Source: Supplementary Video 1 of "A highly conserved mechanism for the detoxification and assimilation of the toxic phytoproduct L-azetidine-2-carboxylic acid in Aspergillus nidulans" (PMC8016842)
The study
AZC (L-azetidine-2-carboxylic acid) is a plant-made analogue of proline that can be misincorporated into proteins. The authors delete two genes, azhA (predicted hydrolase) and ngnA (acetyltransferase, orthologue of yeast Mpr1; labelled ngn2 here), and test how the fungus grows with AZC.

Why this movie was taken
It accompanies measurements of hyphal tip growth in liquid culture, complementing growth tests on plates. Spores were incubated for 18 h at 25 °C, then germlings were filmed in brightfield (63x oil objective). There is no fluorescent marker; the coloured marks appear to be manual tip tracks (MTrackJ), one colour per strain. Layout is a 4 x 3 grid. Rows: WT (blue), azhAΔ (green), ngn2Δ (red), azhAΔ ngn2Δ double mutant (yellow). Columns: nitrogen source urea, urea + AZC, or AZC alone. The clock runs 0 to 45 min; the methods give one image per 15 min, so how the additional distinct movie frames arise is unclear. Scale bars 5 µm.

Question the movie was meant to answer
How does hyphal tip extension compare between strains and nitrogen sources?

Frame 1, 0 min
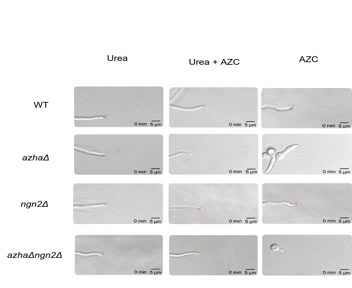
Each panel follows one *Aspergillus nidulans* germling, a spore-derived cell that grows by polarised extension. In filamentous fungi, microtubules and actin carry secretory vesicles to the apex, where new membrane and wall-building enzymes are added while turgor pushes the soft tip forward. That needs steady protein synthesis, and so usable nitrogen. Urea supplies it through urease as ammonium. AZC is a test of both supply and safety: as sole source its nitrogen must be released, yet it can replace proline and misfold proteins. AzhA probably opens the AZC ring by hydrolysis, and Ngn2, like yeast Mpr1, probably acetylates AZC to keep it out of translation. The deletions ask which step each tip depends on.

After 18 h, every strain has formed slender hyphae in urea and in urea + AZC, with the parent spores out of view. With AZC alone, wild type and *ngn2*Δ also show slender hyphae, but *azhA*Δ has rounded spore bodies bearing short, stout germ tubes, and the double mutant is a spore with one tiny outgrowth. These cells have germinated but seem delayed, through nitrogen starvation, toxicity or both. A single frame shows accumulated growth, not current tip speed, and each condition is represented by one chosen field.

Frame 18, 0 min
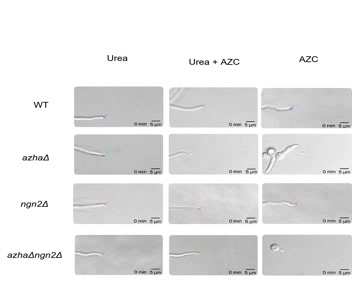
No tip has extended, and no cell has changed shape or branched, in any strain or medium: every hypha, germ tube and spore lies where it did, and the clock still reads 0 min. This is the same starting moment held on screen, so it says nothing about growth rate. In particular, the stillness of *azhA*Δ and the double mutant on AZC alone cannot yet be read as arrest, because the wild-type tip in urea is equally still.

The next time point will separate two possibilities for those stunted cells. If they germinated late but now have a working apical secretion system, their tips should advance. If they lack nitrogen, or misfolded AZC-containing proteins are burdening them, their tips should lag behind wild type on the same medium.

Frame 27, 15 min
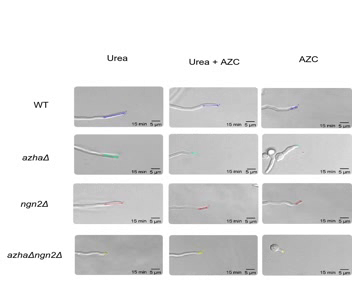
Most hyphae are now extending at their tips. In urea, the wild-type apex advances about 12 µm, *ngn2*Δ about 10 and *azhA*Δ about 7, each adding a narrow tube without branching, which fits active apical secretion. Adding AZC leaves wild type at about 9 µm but cuts *ngn2*Δ to about 5 and *azhA*Δ to about 3. Since urea still supplies nitrogen, this slowing suggests toxicity, probably AZC entering proteins when either enzyme is missing.

On AZC alone, wild type and *ngn2*Δ both manage roughly 3–4 µm, so Ngn2 seems dispensable for using AZC as nitrogen. The *azhA*Δ germ tube and the double-mutant outgrowth barely move, favouring lack of nitrogen or toxicity over simple late germination.

The double mutant gains only 1–2 µm even in urea, so its slow tip in urea + AZC cannot be blamed on AZC here. With one hypha per condition, that may be individual variation.

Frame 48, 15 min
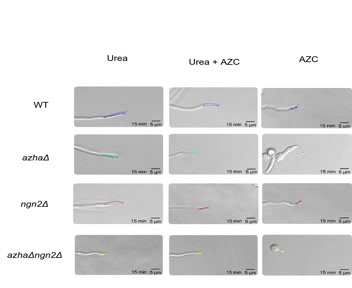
No tip advanced, branched or changed shape in any strain or medium, and the clock still reads 15 min, so this is the same time point held on screen. It does not show a pause in apical secretion, even in the double mutant or *azhA*Δ on AZC alone. With only the 0 and 15 min positions, steady extension cannot be told apart from bursts.

The next interval can test the toxicity idea. If AZC-containing proteins are still building up, *azhA*Δ and *ngn2*Δ tips in urea + AZC should slow further. After 18 h of germination and growth, though, synthesis and clearance of damaged protein may already balance, giving a low but constant speed. Wild type on AZC alone is probably limited more by slow nitrogen release than by poisoning, because its tip advanced much further when urea was present alongside AZC.

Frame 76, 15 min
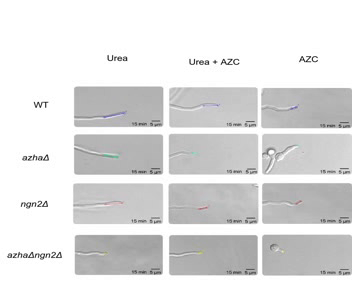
No hypha, germ tube or spore in any strain or medium has grown or changed shape, and the clock still reads 15 min. This is the same time point still held on screen, so it gives no new evidence of slowing or recovery.

The idea that slow nitrogen release limits wild type on AZC alone fits other work, which describes AZC as non-toxic to *A. nidulans* and usable as a poor nitrogen source (PMC5983819). How AZC enters is unsettled: the proline permease PrnB is the obvious candidate for a proline analogue, but it seems to contribute little, and no AZC transporter had been characterised (PMC5983819). Urea might still reduce entry through some other permease, easing toxicity as well as feeding the cell, but that is a guess. The slower *azhA*Δ and *ngn2*Δ tips in urea plus AZC suggest that enough AZC gets in to burden cells lacking either enzyme, though tip positions cannot separate uptake from detoxification.

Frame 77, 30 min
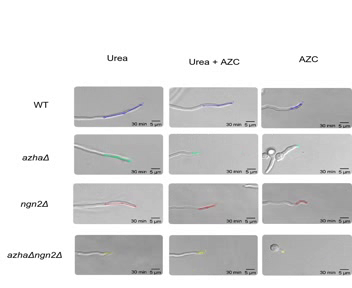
The tips are holding roughly their earlier speeds, so each cell's apical secretion looks close to a steady balance. In urea, wild type adds about 11 µm, *ngn2*Δ about 8 and *azhA*Δ about 7. With urea plus AZC, wild type adds about 8 and *ngn2*Δ about 5, and an untracked *ngn2*Δ hypha entering that field also advances 5–6. *azhA*Δ adds only about 2, a drop from 3 that is within tracking error. AZC-damaged protein is therefore probably not accumulating fast enough to slow *ngn2*Δ further.

On AZC alone, wild type and *ngn2*Δ again add about 3 µm, with *ngn2*Δ turning at its apex while still growing. The *azhA*Δ germ tube and double-mutant outgrowth do not measurably extend, consistent with AzhA being needed to use AZC nitrogen, though poisoning could also stop them.

The double mutant now adds 2–3 µm in urea but only about 1 with AZC, so the earlier view that AZC adds nothing to its slowness weakens, although the difference is not far above measuring error.

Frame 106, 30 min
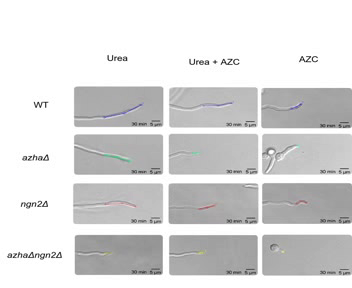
No hypha, germ tube or spore extends, branches or changes shape in any strain or medium. The clock still reads 30 min, so this is the same time point held on screen and gives no evidence of arrest.

Over the whole 30 min, the double mutant's tip has advanced about 4 µm in urea but only 2–2.5 µm in urea plus AZC. AZC therefore seems to add some slowing in this strain, though the gap is small beside the measuring error. The larger limit is already present without AZC, because even its urea tip lags far behind wild type. Losing both enzymes might carry its own cost, or this may simply be a slow or late individual, perhaps with less cytoplasm behind the tip to supply vesicles. Length need not be the explanation: in *A. niger*, apical compartments that keep growing after the cells behind them are cut away do so at an unchanged rate (PMC5519613). With the older parts of these hyphae out of view, the movie cannot separate these possibilities.

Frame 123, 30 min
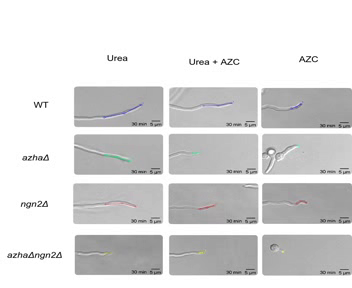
No tip extends and no cell changes shape in any strain or medium. The clock still reads 30 min, so this is the same time point held on screen and says nothing new about apical secretion.

The growth completed so far does allow a fairer reading of AZC's effect, because *azhA*Δ and *ngn2*Δ are already slower than wild type in urea. Measured against its own hypha in urea over 30 min, each strain with added AZC keeps about three quarters of its extension in wild type, just over half in *ngn2*Δ and about a third in *azhA*Δ. This suggests that AzhA carries more of the detoxification here and Ngn2 a smaller share, perhaps because hydrolysis removes AZC while acetylation only masks it. The double mutant should then be the most sensitive, yet it keeps roughly 60%. That figure rests on advances of only about 4 and 2–2.5 µm by one slow hypha per medium, so it is too weak to overturn the idea.

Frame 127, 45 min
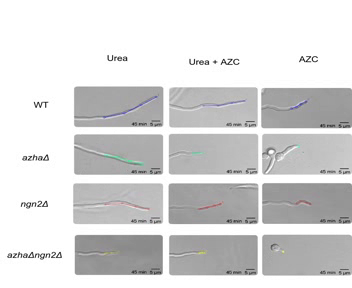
The double mutant's response to AZC is now clearer. With urea alone its tip adds about 3 µm, after 1–2 and then 2–3, so it may be speeding up slightly, as a late hypha building up its vesicle supply might. With AZC added, its tip gains only about 1 µm, as before. The 45 min totals are roughly 6–7 and 3–4 µm, so AZC probably slows this strain too, on top of a slowness already present in urea.

Among the single mutants, *azhA*Δ keeps about 7 µm in urea but only about 2 with AZC, supporting a steady toxic burden without hydrolysis. Tracked *ngn2*Δ adds about 8 and 5 µm, but its untracked neighbour with AZC adds about 7, almost as much as the hypha without AZC, so individual variation weakens the case for Ngn2.

On AZC alone, wild type and *ngn2*Δ still creep forward by roughly 3 µm, while the tracked *azhA*Δ germ tube and the double mutant complete 45 min without measurable extension. A second *azhA*Δ germ tube also shows no clear growth, though its tip lies at the edge of view. AzhA therefore appears necessary for extension there, though starvation and poisoning remain inseparable.

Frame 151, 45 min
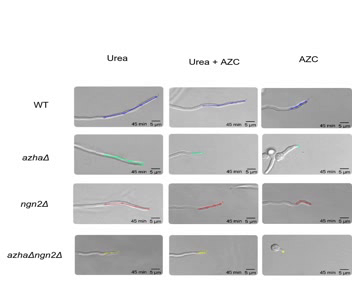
No hypha, germ tube or spore extends or changes shape in any strain or medium. The clock still reads 45 min, so this is the last time point held on screen, not a halt in apical secretion.

On AZC alone, AzhA appears necessary for sustained extension, not for all growth. The *azhA*Δ spores had already made germ tubes, and the double mutant a small outgrowth, before filming. Stored nitrogen in the spore probably paid for that polarised growth, which then stopped as reserves ran out or AZC-containing proteins built up. Moving these cells to urea without AZC would help separate the two, since simply starved tips should resume quickly.

Over 45 min, added AZC leaves about 75% of the extension in urea for wild type, 55–60% for tracked *ngn2*Δ, 30% for *azhA*Δ and about half for the double mutant. AzhA therefore still looks like the main protection, but single hyphae cannot show whether Ngn2 adds to it.

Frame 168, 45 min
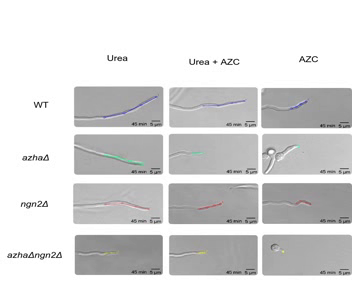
No tip extends and no cell changes shape in any strain or medium. The clock stays at 45 min, so this is the final time point still held on screen and says nothing about arrest.

My last percentages need a caution: the double mutant's one half should not be read as better tolerance than the 30% of *azhA*Δ, because its hypha in urea was so slow. With urea plus AZC, the double mutant advanced only 3–4 µm over 45 min and *azhA*Δ about 6. Losing Ngn2 on top of AzhA may therefore cost further growth, but the double mutant lagged even more without AZC, so that gap cannot be assigned to AZC.

Those slow but continuing tips also bear on the arrest with AZC alone. When urea feeds them, cells without AzhA can keep some apical secretion going despite AZC. Lack of nitrogen therefore probably contributes to the arrest, although greater AZC uptake without urea could also explain it.

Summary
*A. nidulans* hyphae extend by apical secretion, which depends on protein synthesis and therefore on usable nitrogen and sound proteins. At 0 min, after 18 h of incubation, most cells were slender hyphae. On AZC alone, *azhA*Δ had only short germ tubes and the double mutant one small outgrowth.

From 0 to 45 min in urea, wild type extended about 32 µm, *ngn2*Δ 26, *azhA*Δ 22 and the double mutant 6–7. Adding AZC reduced these to about 25, 14, 6–7 and 3–4 µm. Because urea still supplied nitrogen, toxicity is the likely cause in the mutants, probably AZC entering proteins. The smaller drop in wild type may be individual variation, since other work describes AZC as non-toxic to *A. nidulans* and a poor nitrogen source (PMC5983819). Most speeds changed little between intervals, so damage was not visibly worsening.

On AZC alone, wild type and *ngn2*Δ advanced about 9–10 µm, while *azhA*Δ and the double mutant did not measurably extend. AzhA probably opens AZC, releasing usable nitrogen and removing the toxin; Ngn2 probably acetylates it. The movie shows neither reaction.

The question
The movie answers this partly. It ranks the filmed hyphae: wild type is fastest in both urea media, the tracked hypha of every strain is slower with AZC, and *azhA*Δ loses proportionally most, keeping about 30% of its urea extension against 75% for wild type. On AZC alone, growth continues in wild type and *ngn2*Δ but not without AzhA. The clearest evidence is the change from 0 to 15, 30 and 45 min; repeated frames add nothing. One tracked hypha per condition gives no measure of variation, and an untracked *ngn2*Δ neighbour with AZC grew faster than the tracked one in the last interval. Ngn2's contribution and the double mutant's extra sensitivity therefore remain uncertain. Tip positions cannot separate starvation from poisoning.

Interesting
1. The mutants, especially the double, extend more slowly than wild type even in urea. The enzymes may have a role without AZC, or these may be younger or slower individuals. Confidence is low; measure many hyphae matched for length, with complemented strains.

2. Without AzhA on AZC alone, germ tubes formed before filming but then stood still, and the tracked *azhA*Δ tube looks somewhat thicker along its shaft than the hyphae elsewhere. Spore reserves may pay for early polarised growth, with later failure at the tip. I am fairly confident of the arrest, less of its cause. Shift cells to urea or add proline, and image tagged secretory vesicles and actin.

3. The *ngn2*Δ hypha on AZC alone changes direction while still extending. Slow secretion might let the apical vesicle supply centre wander, but wild type curves in urea too, so confidence is low. Compare turning angles at matched speeds, including low nitrogen without AZC, while imaging vesicles.

